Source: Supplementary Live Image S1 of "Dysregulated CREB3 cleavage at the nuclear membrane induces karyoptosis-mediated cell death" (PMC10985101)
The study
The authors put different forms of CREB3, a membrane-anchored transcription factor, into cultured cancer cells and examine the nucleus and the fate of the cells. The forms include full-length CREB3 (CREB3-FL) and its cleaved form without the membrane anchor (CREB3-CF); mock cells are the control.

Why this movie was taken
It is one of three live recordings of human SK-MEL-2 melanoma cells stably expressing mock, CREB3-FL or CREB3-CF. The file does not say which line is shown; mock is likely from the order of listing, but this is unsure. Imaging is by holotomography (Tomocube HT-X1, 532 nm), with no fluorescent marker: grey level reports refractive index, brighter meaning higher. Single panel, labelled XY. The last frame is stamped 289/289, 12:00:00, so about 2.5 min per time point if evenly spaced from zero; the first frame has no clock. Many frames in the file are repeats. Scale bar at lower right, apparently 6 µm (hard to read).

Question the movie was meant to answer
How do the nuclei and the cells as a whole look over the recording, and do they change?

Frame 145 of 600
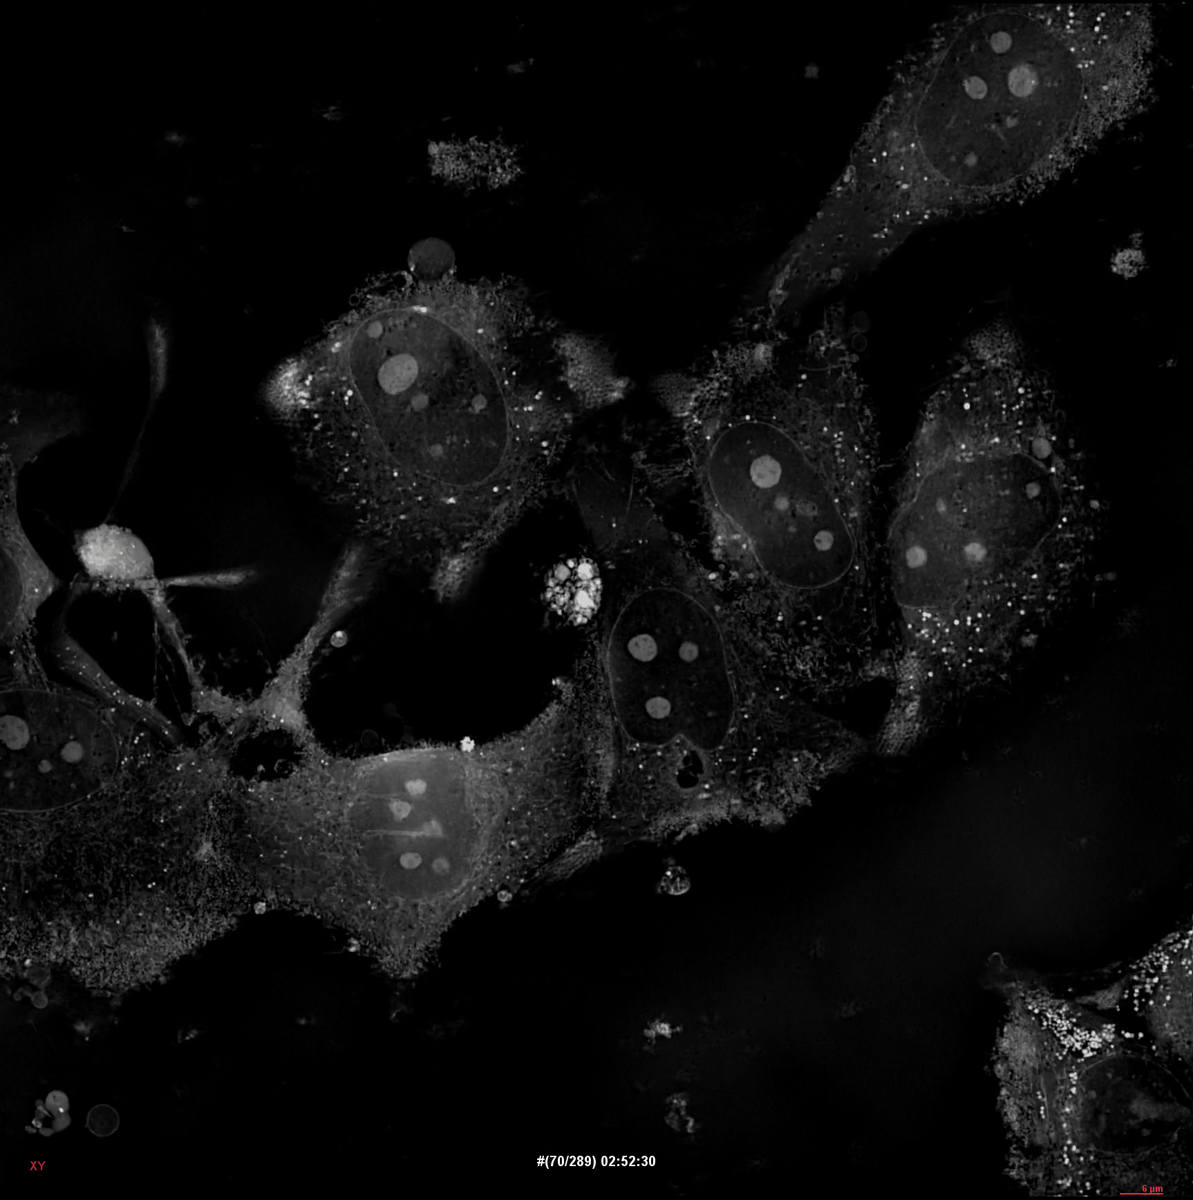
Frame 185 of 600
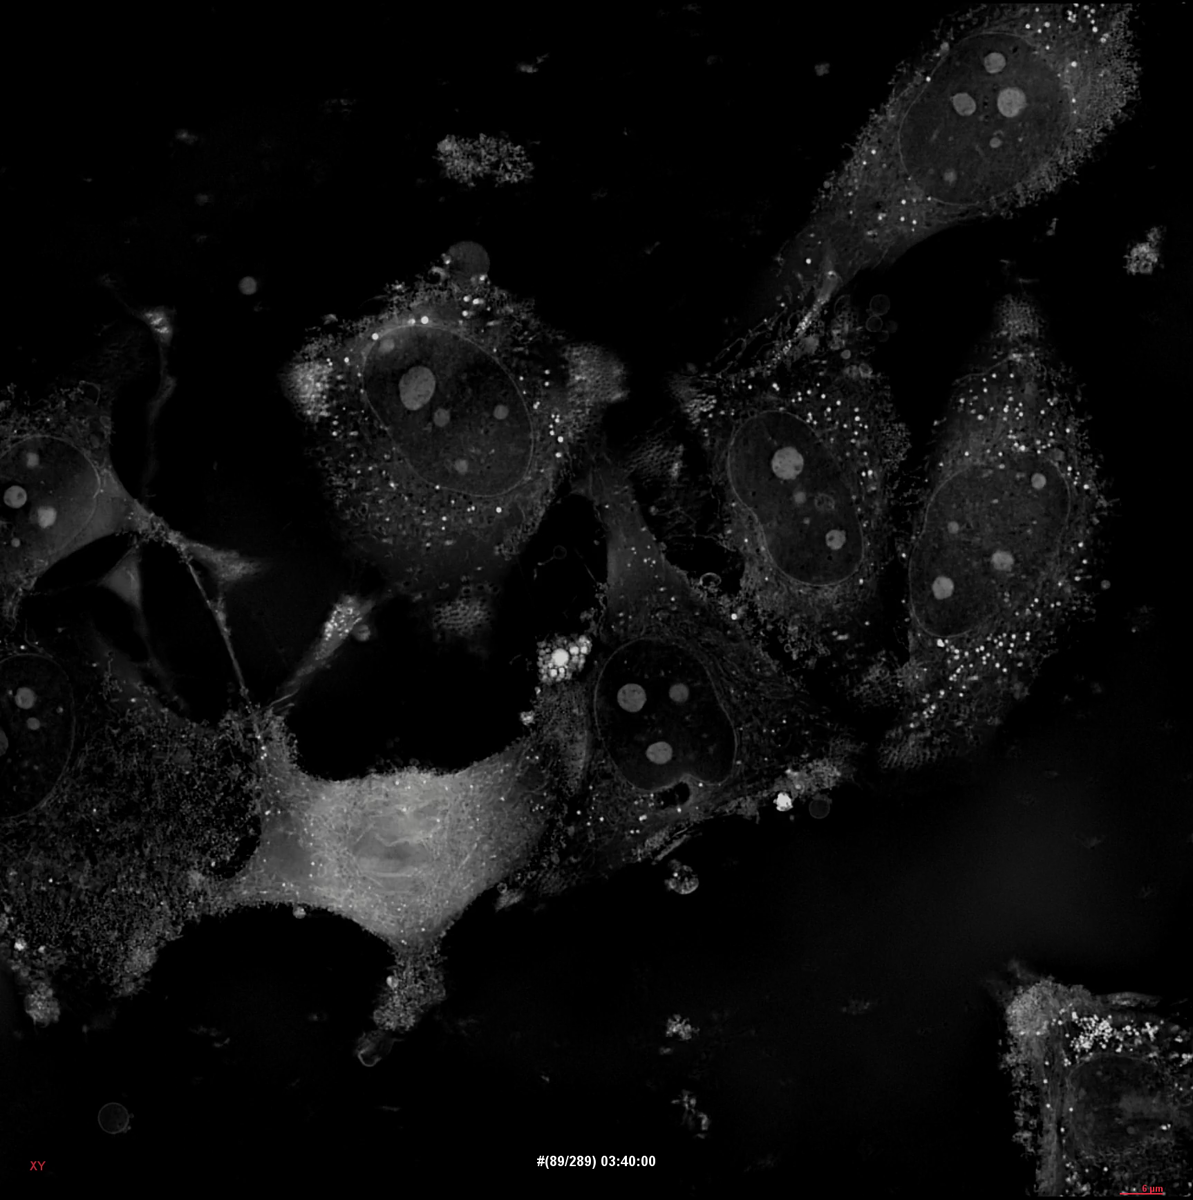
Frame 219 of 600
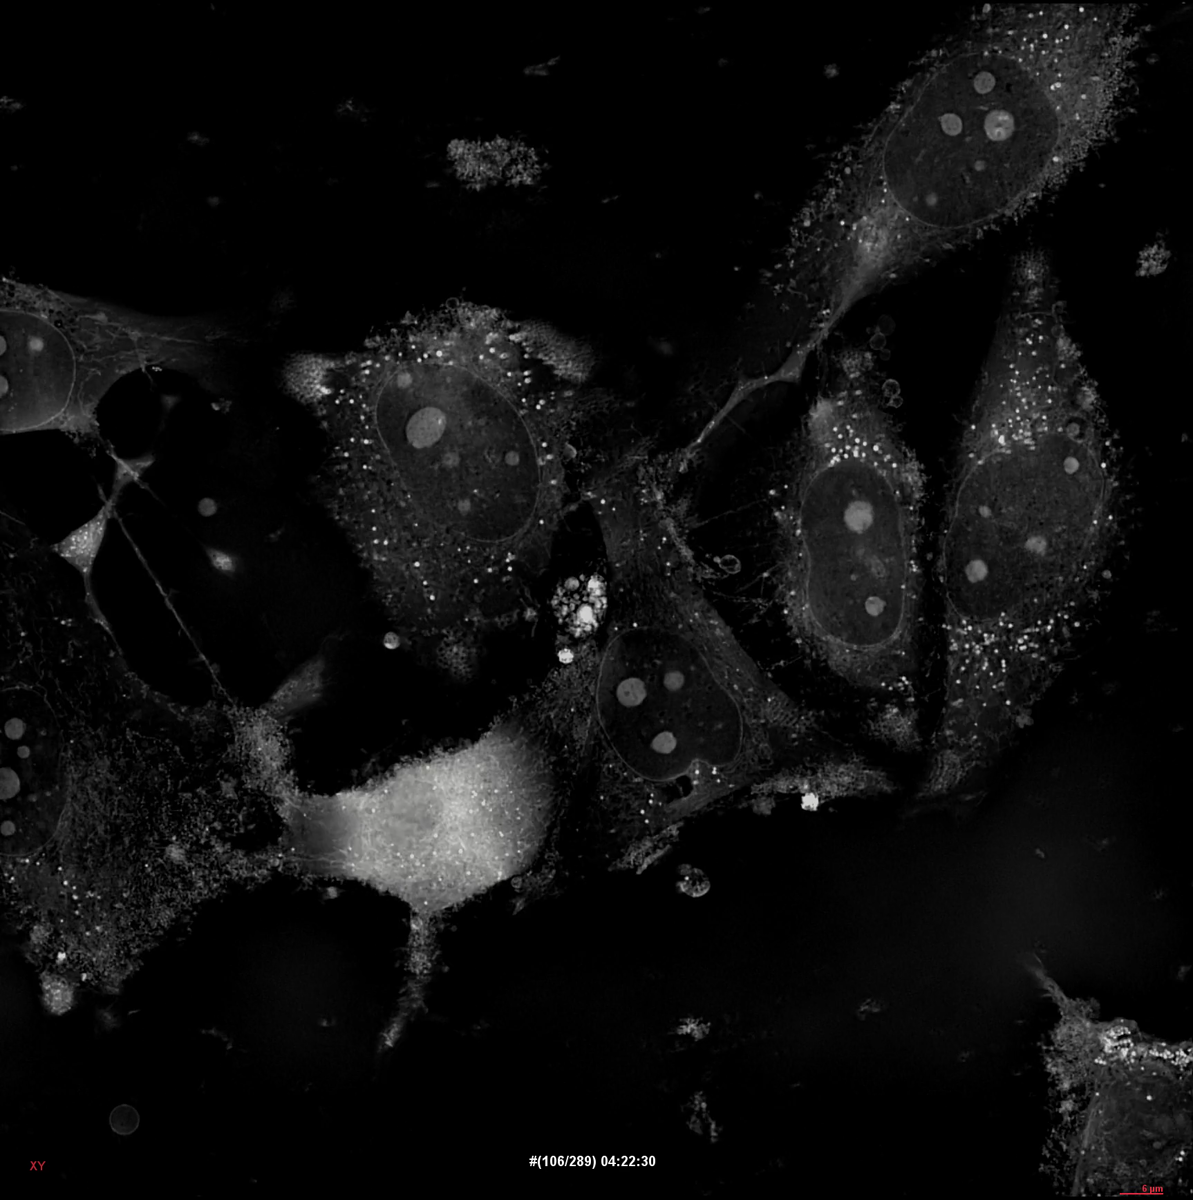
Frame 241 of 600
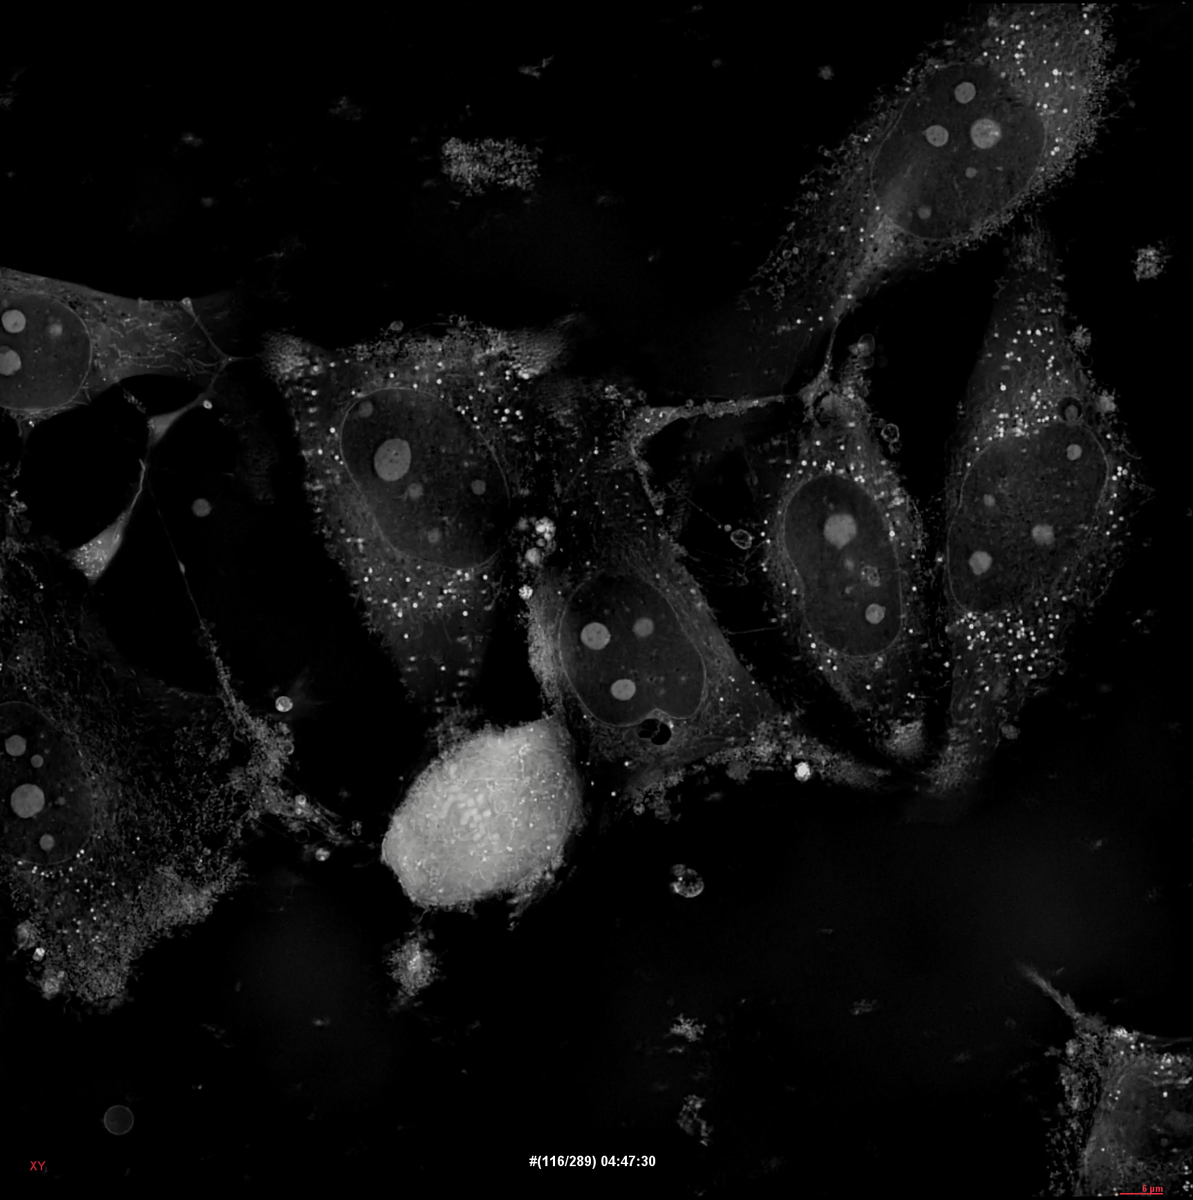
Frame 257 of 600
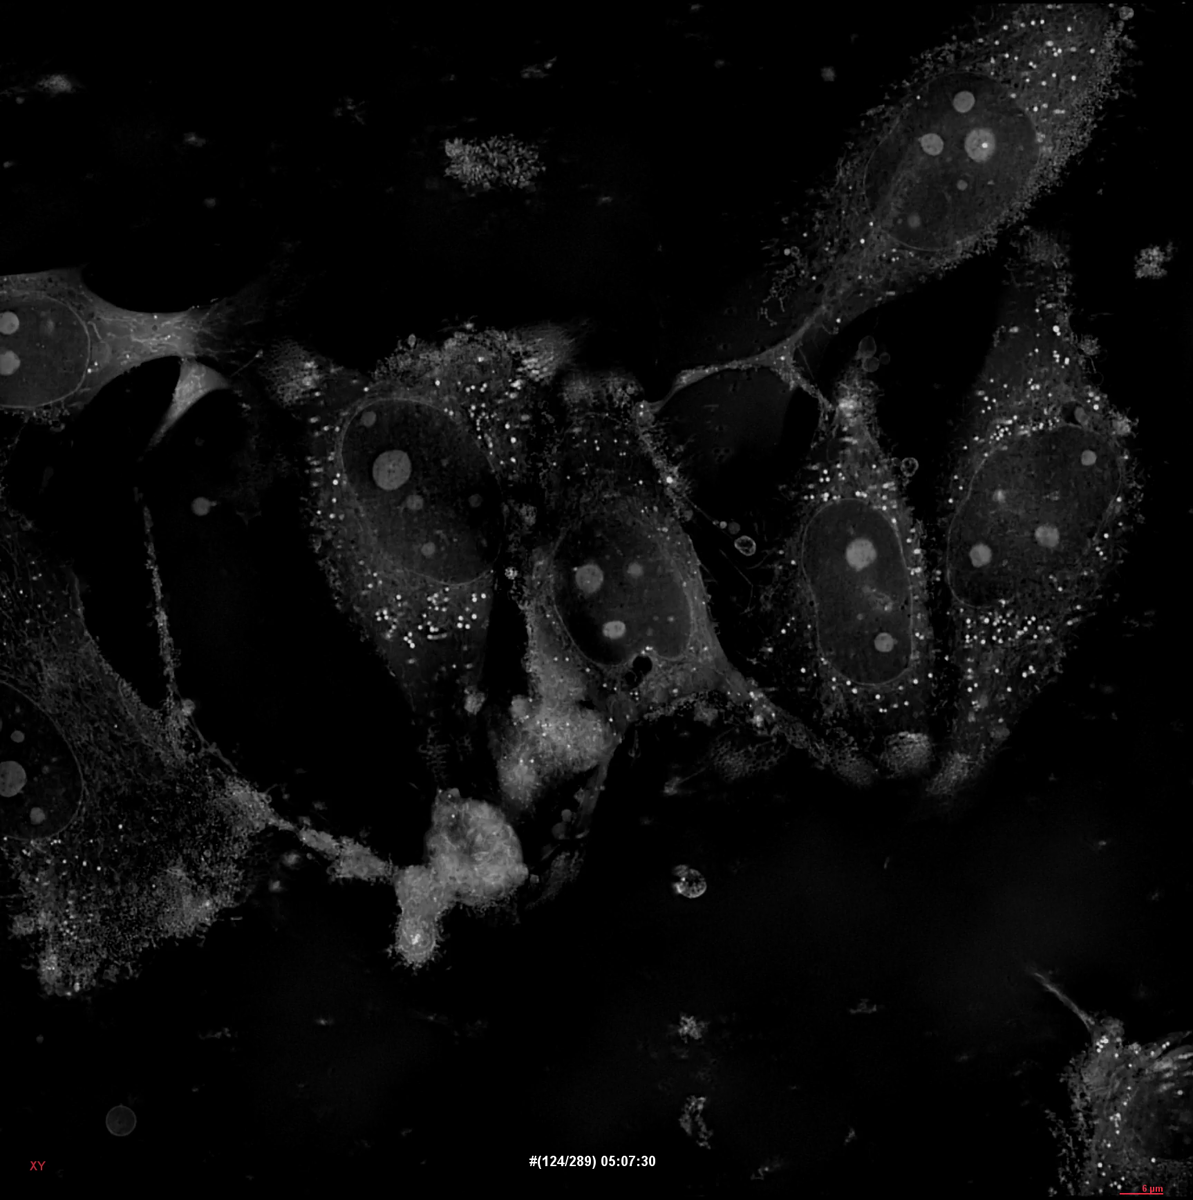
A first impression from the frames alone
Shifting lines cross the only two nuclei whose cells then round up. Seen: straight, forked, wavy or looped lines cross each nucleus and change between time points. The first appears about 65 min before its nuclear outline is lost; the second about 2 h before rounding. Nearby spread nuclei show at most a brief crease, as the rightmost one did near 01:45. Established: nuclei can wrinkle when a cell loses spread area, and dynein-driven envelope invaginations occur near centrosomes shortly before envelope breakdown. Inference: the lines could be wrinkles from slow pre-mitotic contraction, early invaginations, or cytoplasmic fibres over the nucleus. The lead time looks too long for the usual prophase invaginations. If general, unlabelled envelope folding could forecast rounding. Two cells cannot establish that.

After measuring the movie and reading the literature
Moving lines cross two nuclei before rounding
In unlabelled live images, shifting lines that look like wrinkles cross the nuclei of two control melanoma cells one to two and a half hours before they round up, but one of the two cells seen to divide in the paper's movies showed no lines, so they are not a general forecast of division and their cause is untested.

The decisive tests, a lamin marker, a z-stack and inhibitors, cannot be run here, so the cause of the lines is untested. The forecasting idea could be tested and failed as a general rule: of two divisions seen, one had no lines.

The lines themselves are real and precede rounding in 2 of 2 trackable rounding cells of this movie. There are 289 distinct time points 2.5 min apart. In the large flat cell the nucleus is smooth until about 02:40; lines then enter from its edge, fork and multiply until the outline is lost near 04:00. The cell rounds by about 04:35 and splits into two blebbing bodies by 05:07, as in division. In the compact cell a faint line appears at 08:00, clear lines from 08:22, and rounding by 10:35. It does not visibly divide, so its rounding need not be mitotic. Neighbours lack such lines, apart from a brief crease in a nucleus that did not round.

The most likely reading is wrinkling of the envelope as a flattened nucleus loses its spread shape. In the flat cell, projected nuclear area falls by about 30% as lines appear, lines meet notches in the outline, and nucleoli are drawn out along them. But that is one nucleus of three. The compact cell's lines begin without measurable area loss, cell footprint was never measured, and two contracting cells elsewhere show no clear lines. Filaments lying over the nucleus remain possible.

In the CREB3-FL movie a narrow cell divides into two daughters that respread, with no lines up to about 5 min before its outline is gone. Another cell there gains vivid lines; a nucleolus is clear for about 1.5 h after onset and probable for about 2.4 h, and the cell rounds at the frame edge about 2.7 h after onset, fate unknown. So all three nuclei with lasting lines sat in cells that later rounded or retracted, which favours a loose link, while lines are clearly not required for division. A prophase cause is disfavoured by the long leads and by reported prophase unfolding.

The supplement names this movie as mock, so overexpressed CREB3 is not needed for the lines. The paper reports wrinkled nuclei only in CREB3-CF cells, by electron microscopy. The nearest opened work already shows reversible lamin wrinkles on nuclear rounding; only the label-free timing in these few cells is left as new. My line scorer did not separate the compact cell or the unlined divider from controls, so those comparisons rest on unblinded eye scoring.

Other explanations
1. Cytoplasmic fibres or organelles above or below the nucleus (about 20%): FOR - single plane, abundant filaments, paired tube-like lines in the compact cell (frames 496-513). AGAINST - outline notches and deformed nucleoli in the flat cell.
2. Early prophase dynein/microtubule invaginations (about 10%): FOR - in the flat cell lines converge on a bright zone beside the nucleus (158-167). AGAINST - leads of 65 min and over 2 h; none in the S2 divider to frame 212, about 5 min before its outline is gone; PMC13434721 reports unfolding in prophase.
3. Imaging artefact (about 2%): lines move and branch in particular nuclei while neighbours in the same frame stay smooth.
The remainder (about 8%) is unassigned.
Separate question, lines as a forecast of rounding (about 10% as a general rule): FOR - all 3 nuclei with long-lasting lines were in cells that later rounded or retracted, the S2 one about 2.7 h after onset at the frame edge. AGAINST - 1 of 2 seen divisions had none; the rightmost main nucleus had a brief crease and did not round.

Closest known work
Nearest: PMC13650492 (opened by keyword): live lamin B1 imaging; wrinkles form on nuclear rounding, after trypsin-induced rounding and on F-actin loss, and are reversible at low density. Same kind of event; differs in being epithelial, labelled, and not timed against spontaneous rounding in the passages read. Left as new: only the label-free timing of lines before spontaneous rounding in 2 mock melanoma cells, and their absence in 1 dividing FL cell.
PMC10308086 (opened by keyword): excess lamina area held as wrinkles in rounded cells, smoothed on spreading; fixed cells and model.
PMC13434721 (opened by keyword): prophase envelopes unfold.
PMC10165398 (abstract only): interphase cells can round after partial adhesion loss.

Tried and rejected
Automatic ridge scoring: recovers the flat cell and S2 lined cell (up to 28 and 37 per 1000 px) but misses the compact cell's visible lines (0-6) and scores 0-15 on control nuclei and 0-16 on the unlined S2 divider, where it marks nucleolar edges and the nuclear rim; not usable for a general count, so absence in the divider is by eye in one plane. Automatic contours failed in four flat-cell frames and are doubtful after 445 in the compact cell. Leftover wrinkling from the compact cell's early state: rejected, no comparable lines in frames 103-301. Short static structures near nucleoli in the S2 upper-left nucleus: not counted. Fate of the S2 lined cell at the frame edge: unsettled.

